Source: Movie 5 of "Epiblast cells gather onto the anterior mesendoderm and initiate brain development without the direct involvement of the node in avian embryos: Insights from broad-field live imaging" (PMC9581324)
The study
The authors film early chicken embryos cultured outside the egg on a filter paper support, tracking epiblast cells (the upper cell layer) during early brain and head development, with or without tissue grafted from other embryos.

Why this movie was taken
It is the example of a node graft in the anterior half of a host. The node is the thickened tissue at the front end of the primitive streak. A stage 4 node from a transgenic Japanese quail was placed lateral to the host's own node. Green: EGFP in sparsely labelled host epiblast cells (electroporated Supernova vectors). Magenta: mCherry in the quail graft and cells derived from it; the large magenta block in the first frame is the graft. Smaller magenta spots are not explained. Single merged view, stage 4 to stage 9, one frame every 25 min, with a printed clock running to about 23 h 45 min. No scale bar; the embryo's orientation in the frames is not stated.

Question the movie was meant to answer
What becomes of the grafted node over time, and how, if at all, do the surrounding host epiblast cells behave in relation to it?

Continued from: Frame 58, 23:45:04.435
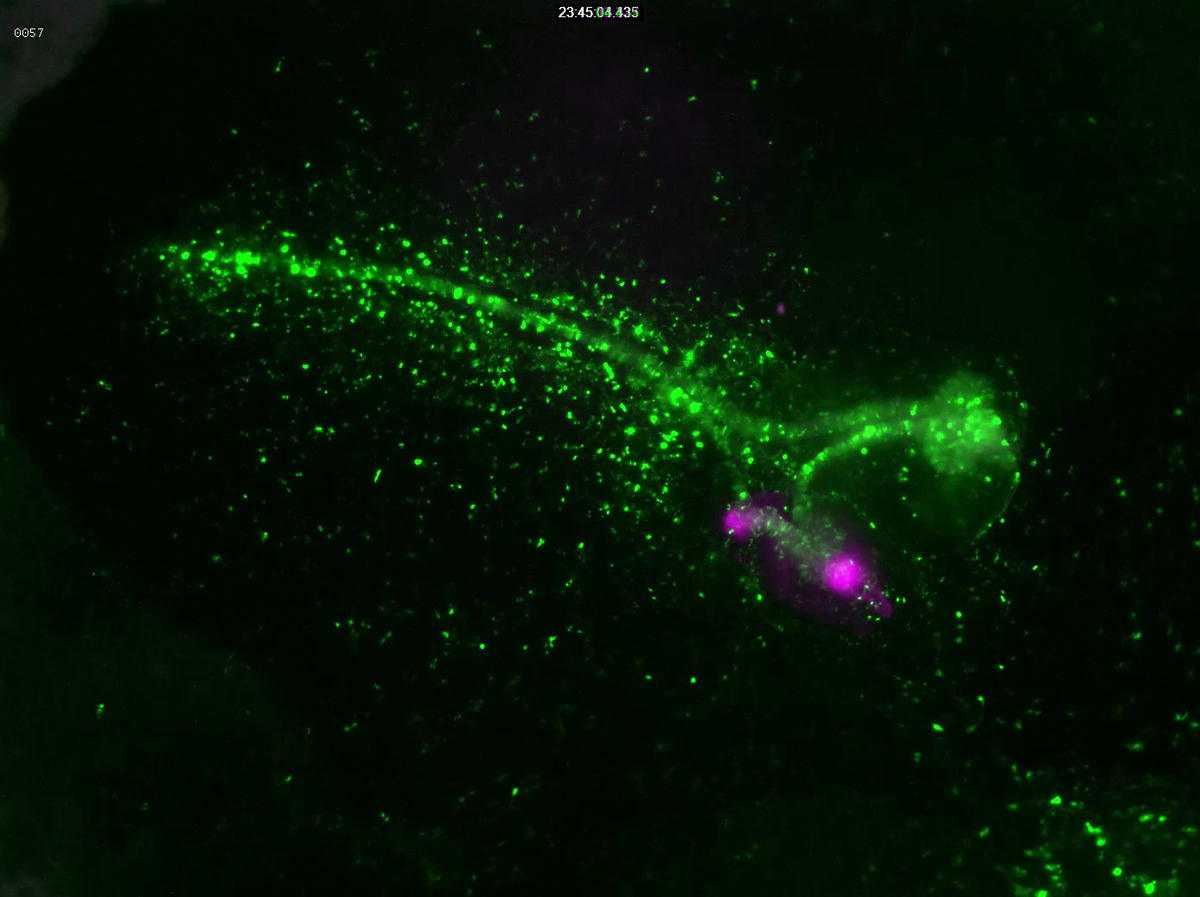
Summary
A grafted organizer makes an axis from its own cells and can turn neighbouring host epiblast into neural tissue; in other work, too, a grafted node forms a miniature axis, a donor rod with a host-derived head-like structure [PMC2762894]. Here the quail node began as a compact mCherry plug (0 h). It narrowed into a two-lobed rod, mainly between 4 h 35 min and 13 h, probably by convergent extension, and shifted inward with the host sheet. The host epiblast meanwhile built its own axis: the head fold and neural groove appeared by about 10 h 50 min, the folds drew together tailward from about 13 h, and optic-like bulges swelled after 17 h 30 min.

Nearby host epiblast closed on the graft from both sides of its long axis, mostly from the border-facing side, between about 9 h 35 min and 19 h, fastest around 11 to 13 h. Beside the graft, EGFP-positive bands emerged by about 14 h and drew together over its bridge by 16 h 40 min, repeating the host's folding sequence. The graft was longest near 16 h, then shortened by about a fifth while the host trunk kept extending. A ridge linking the two rudiments was clear by 18 h 45 min. The movie ends with two head axes joined to one trunk, the second short and without paired bulges.

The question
The movie answers most of this. The graft stays largely coherent, elongates into a lobed axial rod, probably mesendoderm, and spreads a dim mCherry haze around it (0 h, 11 h 15 min, 23 h 45 min). Host epiblast converges on it: in most intervals from 9 h 35 min to 19 h 10 min, over four fifths of the EGFP cells followed on its border-facing flank came closer, while axis-side cells roughly held their distance. Cells across the graft closed on each other by about a tenth of its original width per hour at the height of this, but did not do so consistently along parallel lines away from the graft. The cells then folded along it into a probable second brain rudiment (15 h 25 min to 16 h 40 min, persisting at 23 h 45 min). The reach is short: border cells fall behind and recede, and convergence ends by about 20 h. Because moving cells were followed individually, rising EGFP expression does not explain the gathering. Without neural markers, the movie cannot show whether or when the gathered cells changed fate.

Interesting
First, the graft stops extending near 16 h and then shortens by about a fifth while the host trunk continues. It may lack a sustained tailward progenitor zone, or be bent and compressed as the joined host tissue elongates. I am confident of the stall and shortening, not the cause; part of the shortening is bending. Staining for Brachyury and Sox2, or adding streak tissue to the graft, would test this.

Second, an arched EGFP ridge joins the rudiments after 18 h 20 min. It could be the shared border of two neural plates, lifted as a fold; moderately sure. Sox2 with Pax7 or Tfap2a staining, plus sections, would distinguish neural plate, neural crest border and simple ectodermal folding.

Third, the second rudiment forms no optic-like bulges. It may be delayed, too small, or lacking forebrain identity: in other work the node loses its ability to induce forebrain once prechordal cells begin to leave it, just after stage 4 [PMC13192143]. The absence is clear in this view; the explanation is a guess. Otx2, Six3, Pax6 and Gbx2 staining, longer culture and larger or younger grafts would help.

